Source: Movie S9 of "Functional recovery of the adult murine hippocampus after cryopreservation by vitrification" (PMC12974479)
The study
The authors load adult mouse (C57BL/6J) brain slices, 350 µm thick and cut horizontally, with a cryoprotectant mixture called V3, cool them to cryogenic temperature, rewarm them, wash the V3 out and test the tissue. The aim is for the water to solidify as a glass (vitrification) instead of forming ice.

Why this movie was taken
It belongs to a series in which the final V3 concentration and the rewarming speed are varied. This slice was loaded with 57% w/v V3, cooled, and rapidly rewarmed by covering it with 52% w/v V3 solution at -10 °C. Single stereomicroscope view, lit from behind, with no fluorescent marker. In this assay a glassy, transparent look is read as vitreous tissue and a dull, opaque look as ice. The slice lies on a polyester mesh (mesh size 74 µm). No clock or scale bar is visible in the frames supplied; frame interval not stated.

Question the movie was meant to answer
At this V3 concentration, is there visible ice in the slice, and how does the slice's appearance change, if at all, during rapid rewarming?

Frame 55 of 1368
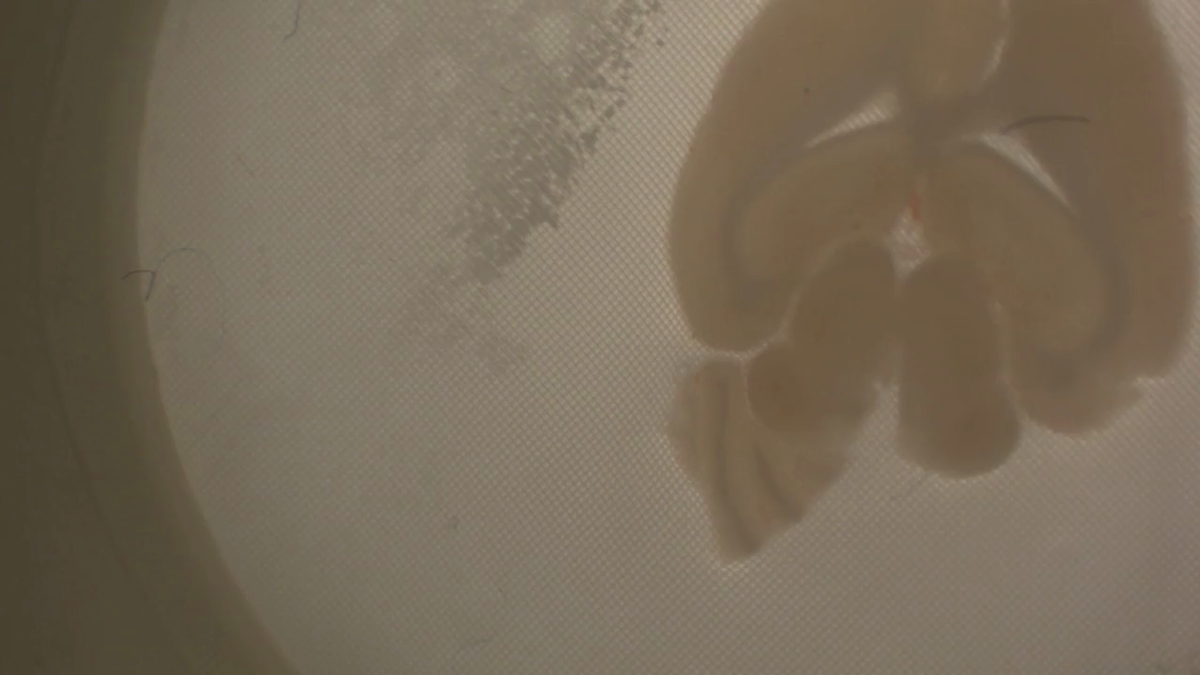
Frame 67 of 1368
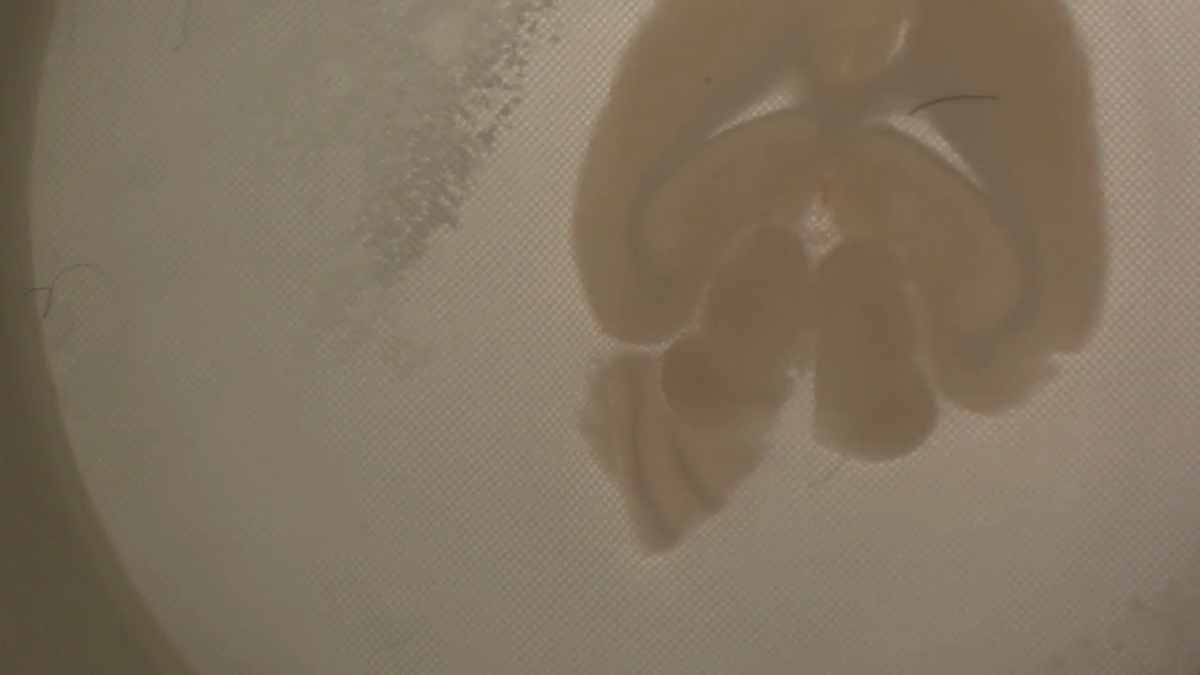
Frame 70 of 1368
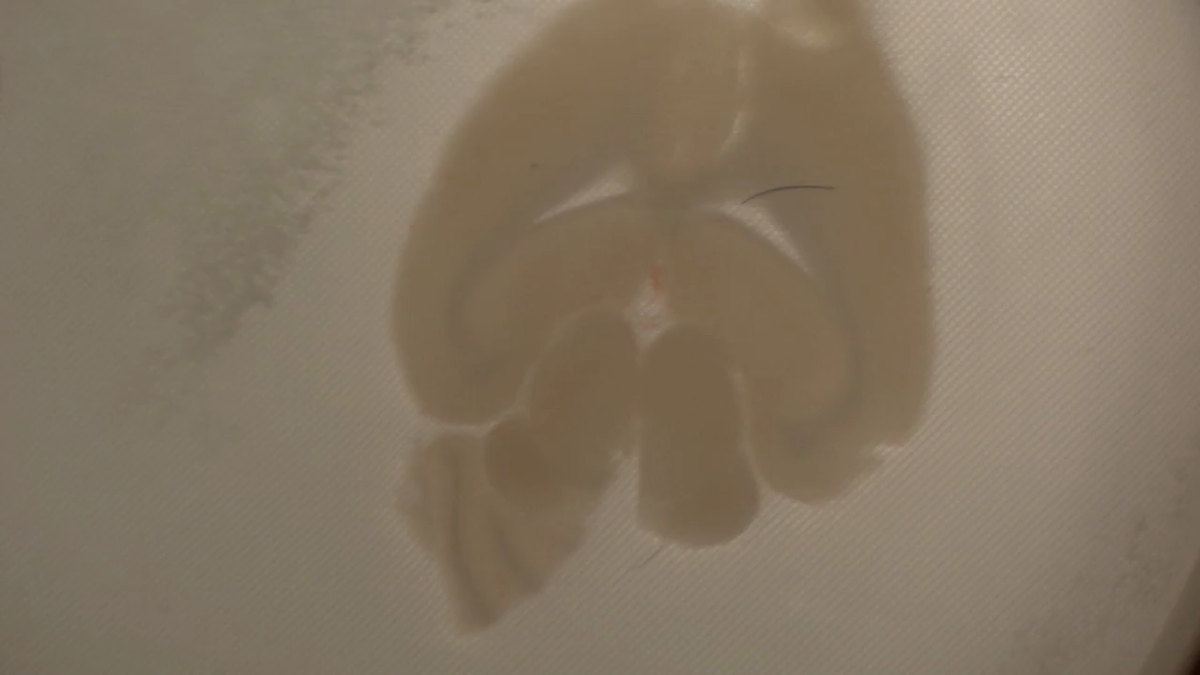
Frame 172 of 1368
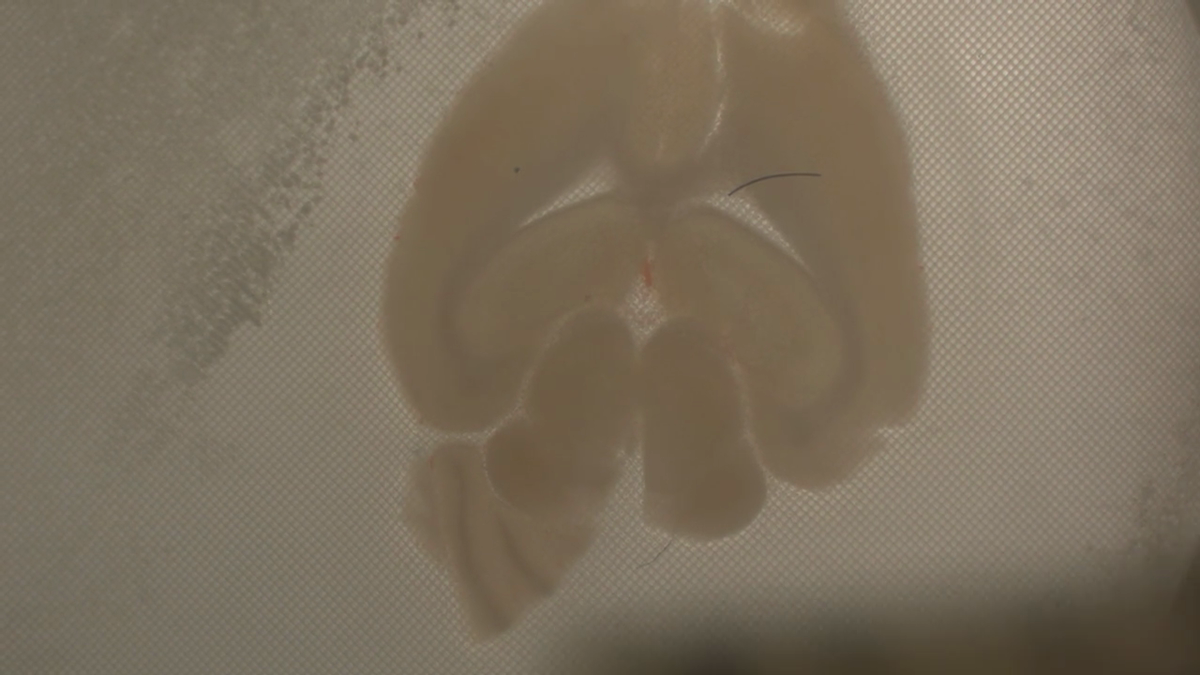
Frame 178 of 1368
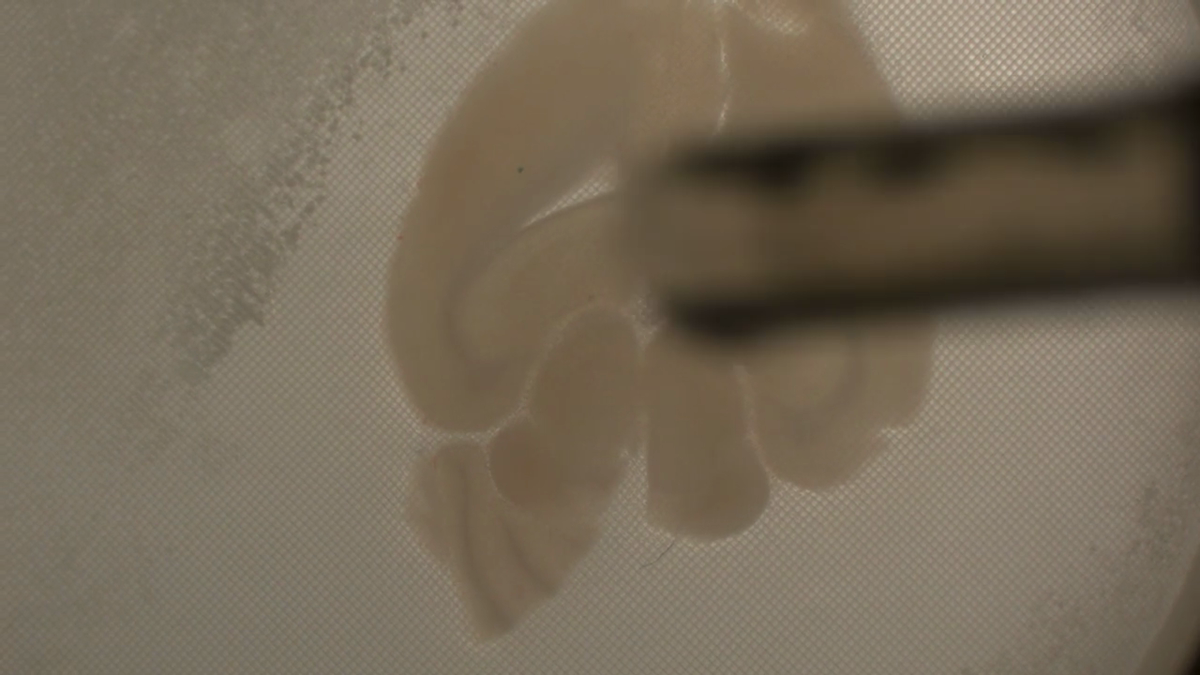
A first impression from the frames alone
Fine fixed mottle before immersion is lost when liquid covers the tissue. Frames: a faint, spatially fixed mottle lies in the palest tissue, strengthens slightly in frontal tissue while the slice is in air, disappears as liquid spreads, and does not return once the view clears. Fixed pattern and loss in step with wetting argue against image grain. Established: small ice crystals scatter light and melt on warming. Inference: 57% V3 may sit just short of complete vitrification, leaving sparse ice from cooling. This is graded against coarser grains at 56% and none at 58%, as recorded in the earlier notes. Surface frost or an unwetted rough cut face would also vanish on wetting. Confinement to pale tissue may only mean it is visible there.

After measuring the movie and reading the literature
Fine ice speckle vanishes when slice is rewarmed
One brain slice loaded with slightly too little antifreeze mixture shows a faint fixed speckle while deeply cold, most likely sparse small ice crystals, and it is lost when rewarming liquid covers it; the authors already describe slight ice in this movie.

Two tests come first because they are missing or unfavourable. No file can identify crystals, and the 57% slice was never immersed in cold, non-melting liquid. A whole-slice grain count did not separate it (38-44 per 10,000 pixels) from the 58% slice (42 and 20), though 59% was lower (12-16).

Tissue with slightly too little cryoprotectant should form a few light-scattering ice crystals on cooling. In the one 57% slice, a fixed irregular dark grain is present in 3 of 3 named regions, medial frontal tissue and both hippocampi. Dry frames match a grain template at 0.63-0.76, against a measured chance ceiling of about 0.2. As liquid spreads the match collapses, for example from 0.58 to 0.06 in right hippocampus between frames 187 and 199, and from frame 400 it stays near chance. Frontal tissue and left cortex keep some match at frames 202-220, so loss there is not clearly instant. In small blocks over the interior, 16 of 23 lost their dry pattern by the last frames but only 4 of 23 by frames 601-670. The strengthening in air resembles that of an inert speck, and confinement to pale tissue is weak.

Is it ice or a rough dry surface? Wetting and warming coincide in this movie. A 56% slice gives the best available test. Liquid, isopentane by its caption, is added by pipette, yet medial frontal grain keeps a match of 0.88 just afterwards, then disappears as the slice warms and darkens; it is not seen at the end. A dry 56% slice loses bolder grain abruptly on warm covering. After covering, only 3 of 40 blocks at 58% and 4 of 47 at 59% lost their pattern, so wetting alone does not generally erase fixed texture, although anatomy or mesh may help those matches. A 59% slice gains grain while immersed during slow rewarming. I infer ice, about 80% likely.

The paper already says so. Movie S9's caption reads 'Slight crystallization from cooling phase', between 'Obvious' at 56% and 'No' at 58%, and the Discussion says slices tolerated it. Figs. S2 and S3 show local or grainy cooling-phase ice under isopentane. The nearest other papers opened concern liver slices and fixed human brain.

What is left is where the ice sits. Medial frontal grain appears in two slices and hippocampal grain in two; cause is untested. This is an ordinary confirmation of the authors' caption.

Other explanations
1. Unwetted rough cut face, optically matched on wetting (about 11%). For: timing in S9; S10 dry count as high as S9 and drier-looking texture is not rare. Against: grain survives added cold liquid in S6 (0.88); 37 of 40 (S10) and 43 of 47 (S11) blocks keep their pattern after wetting. The test is not in the 57% slice.
2. Surface frost (about 6%). For: frost-like deposit beside the slice in S9 fades once liquid spreads. Against: grain follows anatomy; S10 has a frost-like deposit beside the slice without obvious tissue grain.
3. Compression artefact (about 3%). For: visible blocks, propagated static texture, apparent strengthening. Against: frame 79 vs 160 match of 0.34-0.44, pattern tied to anatomy; but frame 85 fails.
4. Mesh moire: excluded for the dry grain by its irregular look; the true lattice appears later in the same places.
5. Native texture: does not return in hippocampus or frontal tissue, but accounts for much striatal texture in S6 (0.64 after rewarming) and perhaps the S10 count.

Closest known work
PMC12974479 (opened; source, nearest): same movie and same conclusion of slight cooling-phase ice; Fig. S2 already marks locally confined ice in striatum. Left as new: only the regional placement and frame timing in this one slice.
PMC12821208 (opened, passages): rat liver slices on cryomesh judged transparent = no ice, opaque = ice; no near-threshold grain in the passages read.
PMC13502592 (opened, passages): fixed human brain, ice-type voids in under-loaded white matter, not grey; regional ice, but fixed tissue and electron microscopy.
PMC13397485 (not opened; search abstract only): CPA concentration needed for vitrification in solutions.

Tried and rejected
- Texture SD over time: rises late because the mesh shows through.
- Whole-slice mesh-notched grain count as a dose measure: separates 56% before/after, but not 57% from 58%; reported as evidence against. A first version returned nothing.
- Outer cortex and edge boxes in S8, S10, S11: contaminated by mesh.
- Frames 70-100 average: blurred by stage motion and focus.
- Growth of grain in air: tracks an inert speck.
- S6 striatal texture as ice: mostly native.
- Separating wetting from melting within S9: not possible.
- S6 grain fall at frames 1250-1401 as melting: rejected, the slice darkens then.

